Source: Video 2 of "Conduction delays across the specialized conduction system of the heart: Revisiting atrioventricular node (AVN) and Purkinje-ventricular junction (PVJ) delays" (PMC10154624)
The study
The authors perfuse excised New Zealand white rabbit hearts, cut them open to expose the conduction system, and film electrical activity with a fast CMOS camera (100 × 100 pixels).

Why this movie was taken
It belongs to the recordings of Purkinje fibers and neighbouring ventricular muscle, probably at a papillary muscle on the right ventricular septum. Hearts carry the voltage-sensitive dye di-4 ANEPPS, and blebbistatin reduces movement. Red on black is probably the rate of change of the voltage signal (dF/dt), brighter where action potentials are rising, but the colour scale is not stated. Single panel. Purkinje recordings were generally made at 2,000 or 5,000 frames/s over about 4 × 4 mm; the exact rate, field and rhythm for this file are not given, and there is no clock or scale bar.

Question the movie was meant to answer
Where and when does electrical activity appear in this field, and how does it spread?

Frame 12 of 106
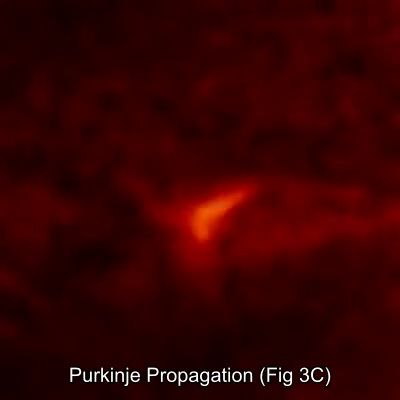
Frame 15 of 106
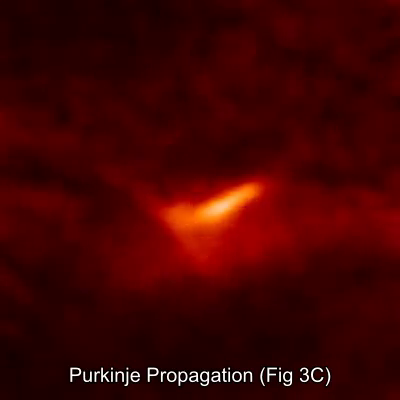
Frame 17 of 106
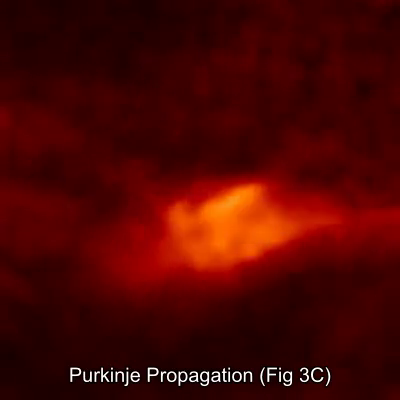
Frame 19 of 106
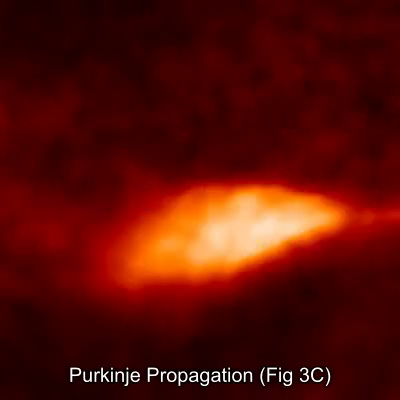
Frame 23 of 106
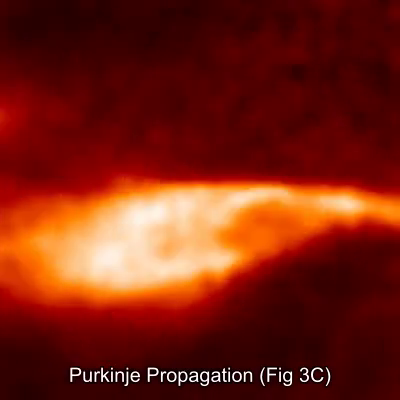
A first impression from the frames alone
The first-firing strip has two upstrokes about seven to eight frames apart. Seen: the strip peaks near frames 14-15, levels off or falls, then its own site brightens more strongly near frame 22 as the surrounding sheet fires. Established: a Purkinje cell that has just fired is refractory, and transfer from fiber to muscle is delayed by source-sink mismatch. Inference: one pixel probably reports a fiber upstroke and then the upstroke of muscle beneath it, which would give a junction delay read optically at one spot. Light scattered from neighbouring muscle could add to the second peak.

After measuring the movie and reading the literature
Fiber and muscle upstrokes share one spot
In one recorded heartbeat, a thin early-firing strip, probably a conduction fiber, shows two voltage rises seven to eight movie frames apart, its own and then one timed with the surrounding muscle; the source paper already plots and explains this.

What cannot be tested comes first. There is no stain, microelectrode or raw fluorescence, so that the strip is a Purkinje fiber, and that a junction sets the interval, is inferred. Everything below is from one movie of one beat.

Seen: a thin oblique strip fires before anything else in view and then brightens again. Its display intensity rises from 55 to 197 at frame 15, dips to 179 at frame 17, and reaches 235 at frame 22. Of 60 strip pixels, 52 show two peaks six to nine frames apart; of 755 bright sheet pixels away from the strip, only 16 have any early peak. The first reader's observation is right.

The simplest biology is two tissues seen through one pixel: fiber first, then papillary muscle. I tested this by filling in the strip from pixels around it, with four mask sizes and four control sites. At frame 14 the surroundings give only 106-155 of 194 units, so the first upstroke belongs to the strip. At frame 22 they give 206-229 of 235. Controls agree within 4 units at those frames. Most of the second peak is therefore what neighbouring muscle alone predicts. The remaining excess, 6-29 units, exceeds control error and may be muscle beneath the strip or a filtered tail of the fiber signal. The reader's refuting condition is nearly met but does not exclude underlying muscle. Nor does the interval prove a delay at a junction there, since the sheet may be excited elsewhere.

Results against a clean fiber reading: the dip is shallow, and the second peak is the taller in 90 of 90 pixels. A third peak timed with the septum appears in 54 of 84 doublet pixels. The muscle sheet has its own pair about 13 frames apart. My search for repeats failed: the early-bump detector marked 749-2534 of 8200 pixels in Videos 1, 3 and 9, without specificity. Repetition rests on the paper's Fig. 4A and 4B, not on my pixels.

The source paper reports the finding directly. Its abstract names doublets of upstrokes as the sign of junctions. Fig. 4C shows the same Y-shaped fibers and a red dF/dt trace with two peaks about 7 ms apart, against one peak in surrounding muscle; Fig. 4D plots delays of 2-13 ms. Methods state that pixels sum several cell layers, and the Discussion covers source-sink mismatch and the uncertainty of true local delays. Fig. 4C has the taller peak first, unlike the movie; normalisation or site choice could explain that.

The observation is real and the interpretation plausible, but nothing in it is new.

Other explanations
1) Second peak wholly lateral scatter or blur (sub-case of mixing), about 25%: for, infill 88-97%; against, a small local excess, and the paper's stated 200 um depth of view. 2) The interval is the junction delay at that very spot, set by source-sink mismatch, about 30%: for, it lies in the published 2-13 ms if a frame is about 1 ms (inferred from Fig. 4C); against, muscle may be excited from another junction, a limit the authors state. Not testable here. These two overlap with the main account and do not sum to one. 3) The fiber firing twice, under 2%: refractoriness (established knowledge); the second peak follows the sheet. 4) Transitional-cell double potentials, about 5%: not resolvable. 5) Movement, display scaling or filter ringing, about 3%: against, the first peak is local and published F traces show the early rise; but raw data were not available, and a 13 ms derivative kernel is longer than the interval if frames are about 1 ms, so heights and gap are approximate.

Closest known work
PMC10154624 (opened; source) is the nearest: same field by geometry, same doublet, interval and explanation; only the relative peak height differs. Nothing is left as new in the finding. PMC12089142 (opened, passages): rabbit right-ventricular endocardial optical mapping; models 5-8 ms anterograde junction delay but could not visualise individual junctions. PMC4400155 (opened, passages): rabbit optical upstroke split into depth-weighted and lateral-scattering parts, with a different near-infrared dye and epicardial recording; supports optical mixing, shows no Purkinje doublet in the passages read. PMC6798176 (search opening only): optical upstrokes and spatial averaging. Joyner-group microelectrode double potentials are cited by the source, not opened.

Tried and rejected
Saturation or repeated frames as the cause: rejected. Doublets as a marker of fibers alone: rejected, since the sheet shows its own later pair. Counting repeats in Videos 1, 3 and 9 with an early-bump detector: failed, since it is not specific to fibers; an earlier claim of 2 of 2 repeats is withdrawn. Separating underlying muscle from lateral scatter by infill: inconclusive.

